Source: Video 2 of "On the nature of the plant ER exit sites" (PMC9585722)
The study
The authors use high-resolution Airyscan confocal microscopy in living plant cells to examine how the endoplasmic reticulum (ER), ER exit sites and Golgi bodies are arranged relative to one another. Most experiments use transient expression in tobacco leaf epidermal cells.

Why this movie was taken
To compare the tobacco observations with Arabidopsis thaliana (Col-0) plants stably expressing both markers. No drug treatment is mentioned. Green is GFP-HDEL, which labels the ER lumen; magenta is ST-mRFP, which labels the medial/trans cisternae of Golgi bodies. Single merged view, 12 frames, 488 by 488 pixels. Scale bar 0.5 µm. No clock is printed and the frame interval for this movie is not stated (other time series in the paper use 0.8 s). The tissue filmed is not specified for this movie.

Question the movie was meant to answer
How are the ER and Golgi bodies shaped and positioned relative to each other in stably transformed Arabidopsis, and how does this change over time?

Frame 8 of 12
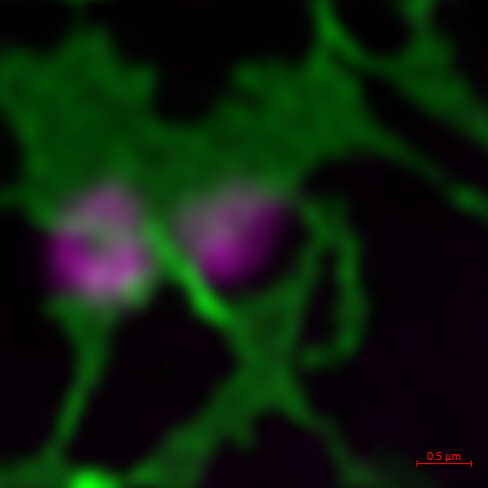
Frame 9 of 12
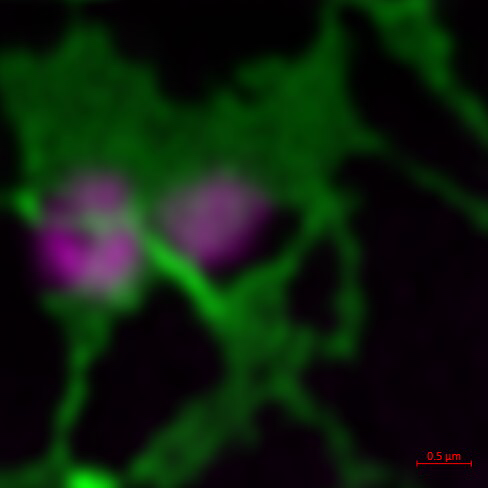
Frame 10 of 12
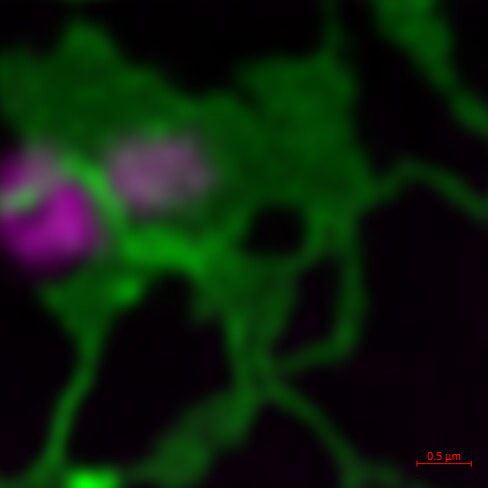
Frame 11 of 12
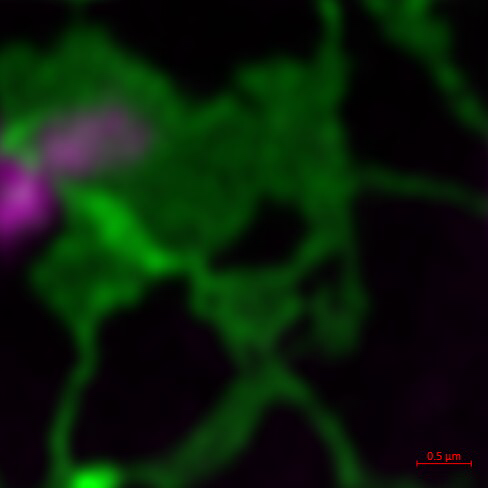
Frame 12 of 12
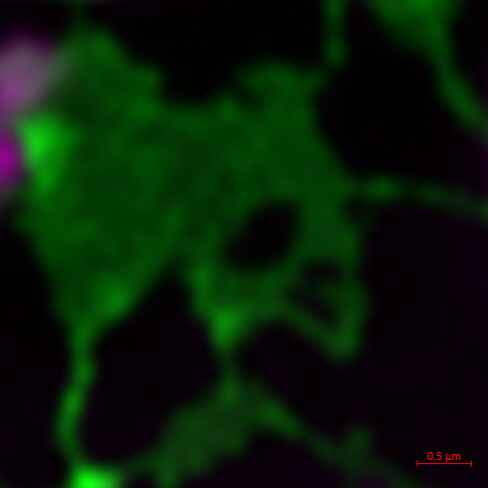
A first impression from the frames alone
A bright ER subdomain travels with the running Golgi stacks while the rest of the network stays. Seen: when both stacks run, the bright ER arches around the ring-shaped stack (frame 10). Its leading end advances and its body thickens behind the stacks (frame 11), and in frame 12 a compact bright wedge lies against them. The sheet outline, lower tubules and luminal spot barely move. Established: plant ER and Golgi can move together on actin-myosin and be tethered. Inference: only a local ER patch is coupled to the stacks, not the sheet they overlap. The alternative is ER flowing along the same track without attachment. Whether the frame 12 wedge is the frame 11 strand is unproven.

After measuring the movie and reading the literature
Bright ER strand follows two departing Golgi stacks
In one filmed event, a bright strand of endoplasmic reticulum beside two Golgi stacks vanished from its place as they moved off and a bright clump appeared right behind them, but in the paper's other movies bright ER near a moving stack more often stayed behind.

The decisive tests, photoactivating the strand and filming faster over a wider field, cannot be done on this file. A count in the other two movies goes against a general rule: of 13 stack-run segments with bright ER nearby, the bright ER fitted moving in 3, staying in 8 and neither in 2 (automatic tracks, unchecked). What follows is a claim about one event.

In that event two Golgi stacks that had been nearly still move off to the upper left, with a bright strand of ER lumen between them. The right-hand stack moves about 75, 87 and 86 px per frame; the strand's centre moves 50, 19, then 110 px, so it lags and catches up. Between frames 11 and 12 the strand's old place falls from 1.77 to 1.04 times sheet brightness, while a wedge just behind the stacks rises from 1.15 to 2.13. The wedge holds about 85% of the strand's excess signal. A fixed luminal spot rules out drift, and the upper sheet outline is stable.

Two parts of the first reading fail. The lower network does move: its overlap between frames 11 and 12 is the lowest of the movie. And the bright ER was building well before the run.

I favour ER attached to or wrapped around the stacks, stretched and then retracting, at about 50%. Attachment is inferred, as is the identity of strand and wedge. Movement along a shared track and a different ER element in frame 12 both remain. In Video_1 a bright cluster keeps beside one moving stack, while another stack leaves its bright neighbour behind. A lumenal marker cannot tell a special domain from thick or folded ER.

The paper prints this sequence as Fig. 3A to show tubules threading through Golgi, without the last two frames. Its '0 s' panel appears to be movie frame 10, which correlation places after frame 9. The caption says tobacco while the supplement lists Arabidopsis, and scale bars differ, so species and speeds are unsafe.

The biology is familiar: exit sites in ER cavities stay with streaming Golgi (PMC7322076), trapped Golgi drag ER (PMC5853478), and a review lists these pulling and carrying models (PMC5216105). What is left is the lag-and-collapse shape of a single event.

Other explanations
1. ER and stacks move along one actin track without attachment: about 30%. For: 8 of 13 segments elsewhere show nearby bright ER staying, so nearness alone does not mean coupling. Against: the wedge's close fit to the stacks, and the persisting Video_1 pair. Not excluded.
2. The frame 12 wedge is another ER element, the patch ahead at (140,20) or ER from outside the field: about 18%. For: nearer in image coordinates, field edge cuts the view. Against: it needs about a fourfold rise in excess at the moment the strand vanishes.
3. Frame order, drift, saturation or display: about 2%. Against: correlation order, fixed spot, pixel values.
4. A sheet folded or seen on edge may explain the brightness; it is compatible with 1, 2 and the best explanation.

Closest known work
Nearest: PMC7322076 (passages opened), Takagi 2020, Arabidopsis. ER exit sites stay with streaming Golgi, and those in ER-network cavities stay there while moving, with mCherry-HDEL. Same: local ER and Golgi move together unforced. Differs: exit sites and cavities, not a bright lumenal strand.
PMC5853478 (passages opened), Osterrieder 2017, Arabidopsis. ER remodelling followed trapped Golgi in 41 of 45 control events and 15 of 53 in AtCASP-deltaCC. Same: ER follows Golgi. Differs: laser pulling after latrunculin in the confocal set-up.
PMC5216105 (passages opened), review: ER pulled by organelle, ER carrying organelle, or both driven. Same models, no such event.
PMC9585722 (source, opened): tubules through and around stacks.
daSilva 2004 and Sparkes 2009: seen only as cited, not opened.
LEFT AS NEW: only the lag-then-collapse form of one spontaneous event, with one uncertain link.

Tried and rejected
'Bright ER near a running stack travels with it' as a rule: rejected, 8 of 13 segments in the other movies fit staying. Frame-order artefact: rejected for the movie (cost 1.398 with frame 10 in place, 1.621 if first). Drift: rejected by the fixed spot; local shift estimates were too scattered in remodelling regions to use. A check's sheet reference for frames 11-12 was wrong and redone in a check. The leaving-stack track in a check jumped to a neighbour, so a check centroids were used. Two stacks entering Video_1 had no bright patch above threshold nearby at the start of their tracked segment, then met a bright arc while slowing, so that arc was not shown to arrive with them.

